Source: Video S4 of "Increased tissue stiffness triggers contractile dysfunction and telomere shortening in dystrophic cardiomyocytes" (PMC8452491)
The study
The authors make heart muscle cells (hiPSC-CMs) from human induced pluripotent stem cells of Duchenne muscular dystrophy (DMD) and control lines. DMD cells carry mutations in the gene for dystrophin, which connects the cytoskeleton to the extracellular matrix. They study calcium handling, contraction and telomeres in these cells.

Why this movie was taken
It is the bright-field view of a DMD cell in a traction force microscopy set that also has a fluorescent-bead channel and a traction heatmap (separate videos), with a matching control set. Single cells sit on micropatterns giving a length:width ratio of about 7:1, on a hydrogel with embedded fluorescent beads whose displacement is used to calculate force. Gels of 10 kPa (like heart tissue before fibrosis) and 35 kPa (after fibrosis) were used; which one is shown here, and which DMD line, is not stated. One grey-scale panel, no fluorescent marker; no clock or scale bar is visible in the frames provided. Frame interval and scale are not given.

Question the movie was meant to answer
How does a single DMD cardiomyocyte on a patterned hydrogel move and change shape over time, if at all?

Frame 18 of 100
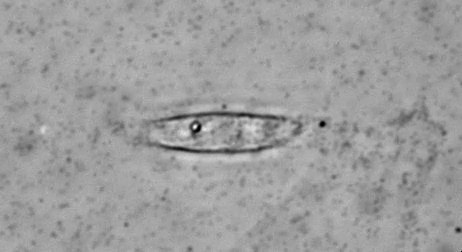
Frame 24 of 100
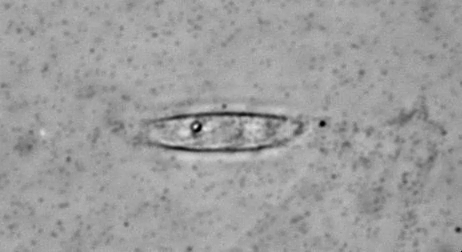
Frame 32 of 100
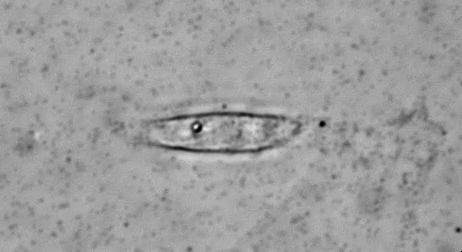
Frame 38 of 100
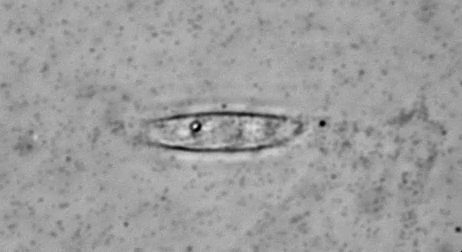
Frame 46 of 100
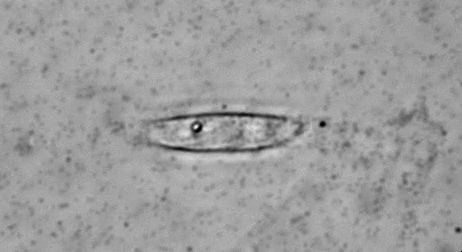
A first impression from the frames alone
The two halves of one cell are out of step in every beat, with the same order each time. Seen: in each twitch (onsets near frames 16, 31, 47, 62, 77, 93) the far tip draws in first while the inclusion stays nearly still. As the far tip releases (e.g. frames 34, 49-50, 65-66, 80, 95-96) the inclusion moves toward its own tip, then takes several frames to return. The far half is briefly longer than at rest. Known: tug-of-war between sarcomeres in hiPSC-CMs is reported as largely random from beat to beat. Inference: a fixed order points to a built-in difference along the cell, such as delayed calcium release, slower or weaker myofibrils, or a viscous near half. Passive cytoplasmic lag alone would not readily overstretch the far half.

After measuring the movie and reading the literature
One heart cell beats as two staggered halves
In the one dystrophin-lacking heart cell filmed, the half at one end shortened first and the other half about two frames later in all six full beats; the cause is untested, and the one control cell shows a milder version, so this cannot be credited to the disease.

The tests that would name the cause (calcium along the axis, labelled sarcomeres, more cells, isogenic pairs) cannot be run on these movies. What follows is one DMD cell and one control cell.

Seen. In six of six beats the end farther from the bright inclusion draws in first, by about 2 px, while the inclusion hardly moves; as that tip lets go, the inclusion and the cytoplasm around it travel about 1 px toward their own tip and return over some six frames. The near half reaches peak shortening 2.1-2.4 frames after the far half and relaxes 4-5 frames later. The order holds for every landmark set tried; the size of the lag does not. The inclusion is not sliding alone, and background motion is not beat-locked.

The stretch of the far half is weaker: 0.2-0.5 px in six of six beats with the inclusion as divider, near noise for some other dividers, and reversed if the cell is split left of the inclusion.

The gel agrees in part. Under mid-cell it moves 1.2-2.0 frames later than under the far end, six of six beats, and recovers far more slowly. The mid-cell traction spot is about two frames late in five of five beats. But the left end of the gel is not late: beads there peak and recover much like the far end, and left traction peaks before the mid spot. So 'two halves' describes the cell's internal motion better than the forces at its ends.

Inferred. The near half is shortest while the far half has already re-lengthened, which a passive element would not readily do. I therefore favour serial active segments around a mid-cell anchorage, about 70%; a passive or viscoelastic middle remains possible. Whether the near segment is switched on late or is only slow is undecided.

Disease. Not supported as specific. In the control S1 the right half leads in seven of seven beats by 0.1-1.2 frames depending on the divider; its gel ends move nearly together in S2 and S3.

Print. The paper reports whole-cell force, velocity, area and calcium; its text, Figures 2 and 3 and both supplements show no half-to-half timing. The nearest opened paper, PMC13574337, finds sarcomere tug-of-war in such cells, largely random between beats, and suggests fixed differences may take over in disease. What is left as new is a fixed half-cell order in one cell: a new case of a known kind, with its cause unknown.

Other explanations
1) Gel drift or shake: against; axial background is tiny and not beat-locked. Below 2%.
2) Inclusion sliding alone: against; patches without it move alike and the gel under mid-cell is late too. Below 5% as the whole cause; may add amplitude.
3) Focus change or bulging: could distort amplitudes and the small overstretch; cannot easily explain the late gel signal. About 5%.
4) Rolling shutter: skew is below one frame, against a lag of about two. Below 1%.
5) Passive near half or slow mid-cell adhesion (viscoelastic return after the far half pulls): fits the simultaneous fast recovery of both gel ends with a late middle; against it, the near half shortens below rest while the far half unloads. About 20%.
6) Random sarcomere tug-of-war as the cause of the order: against; same order in 6 of 6 beats. It may operate at finer scale, which this movie cannot resolve.
7) Caused by dystrophin loss: not testable with one cell per group. Against specificity: in the control S1 the right half also peaks first in 7 of 7 beats, by 0.9-1.2 frames (split x=200), 0.35-0.7 (x=244), 0.1-0.6 (x=260).

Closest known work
Nearest: PMC13574337 (eLife 2026; opened, passages). hiPSC-CMs on patterned 5-85 kPa gels: serial sarcomeres compete, some overextend, synchrony falls with stiffness. Same: internal length exchange in the same cell type and format. Differs: single-sarcomere scale and largely random from beat to beat, though it allows fixed (static) differences and proposes these may dominate in disease. Left as new: a fixed half-cell order over six beats, with a late mid-cell traction spot, in one cell.
PMC11208611 (CONTRAX; opened, passages): DMD hiPSC-CMs on 10/35 kPa 7:1 patterns; reports loss of 'synchronicity' in DMD on 35 kPa. Its Discussion ties beating synchronicity to pacing, not to halves of a cell; no definition was found in the passages read, so overlap is not fully excluded.
PMC8933505 (opened, passages): DMD iPSC-CMs on 7:1 patterns with motion heatmaps; no half-to-half timing found.
PMC3605579 (opened, passages): calcium line scans in iPSC-CMs; caffeine-evoked release often asynchronous on unstructured substrates; no mechanics of halves.
PMC12143780 (abstract only): early local shortening launches an extending wave along frog muscle fibres.

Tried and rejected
Rejected: drift, repeated frames, inclusion-only sliding, rolling shutter. Withdrawn from my first draft: that the distal far half is not overstretched; this holds with the x=228 landmark (0.08+/-0.06 px) but not with x=238 (0.19+/-0.03 px). Looked for a travelling wave: 25% rise about 0.35-0.5 frame distally, 0.92 at x=182-213, 1.9-2.1 on the left; graded, but a wave and a two-step pattern could not be separated. A late left end in the beads was looked for and not found. Control overstretch looked for in S1: right half late-minus-rest -0.19 to +0.12 px with the split at x=200, not clearly different from rest. Not converted to milliseconds: 1 Hz would imply about 15 frames per second and a lag near 0.15 s, but the control has about 13 frames per beat, so frame rate or pacing is uncertain. Heatmap values come from inverting the colour scale, so only timing was used; the S3 middle trace is near floor and was ignored.

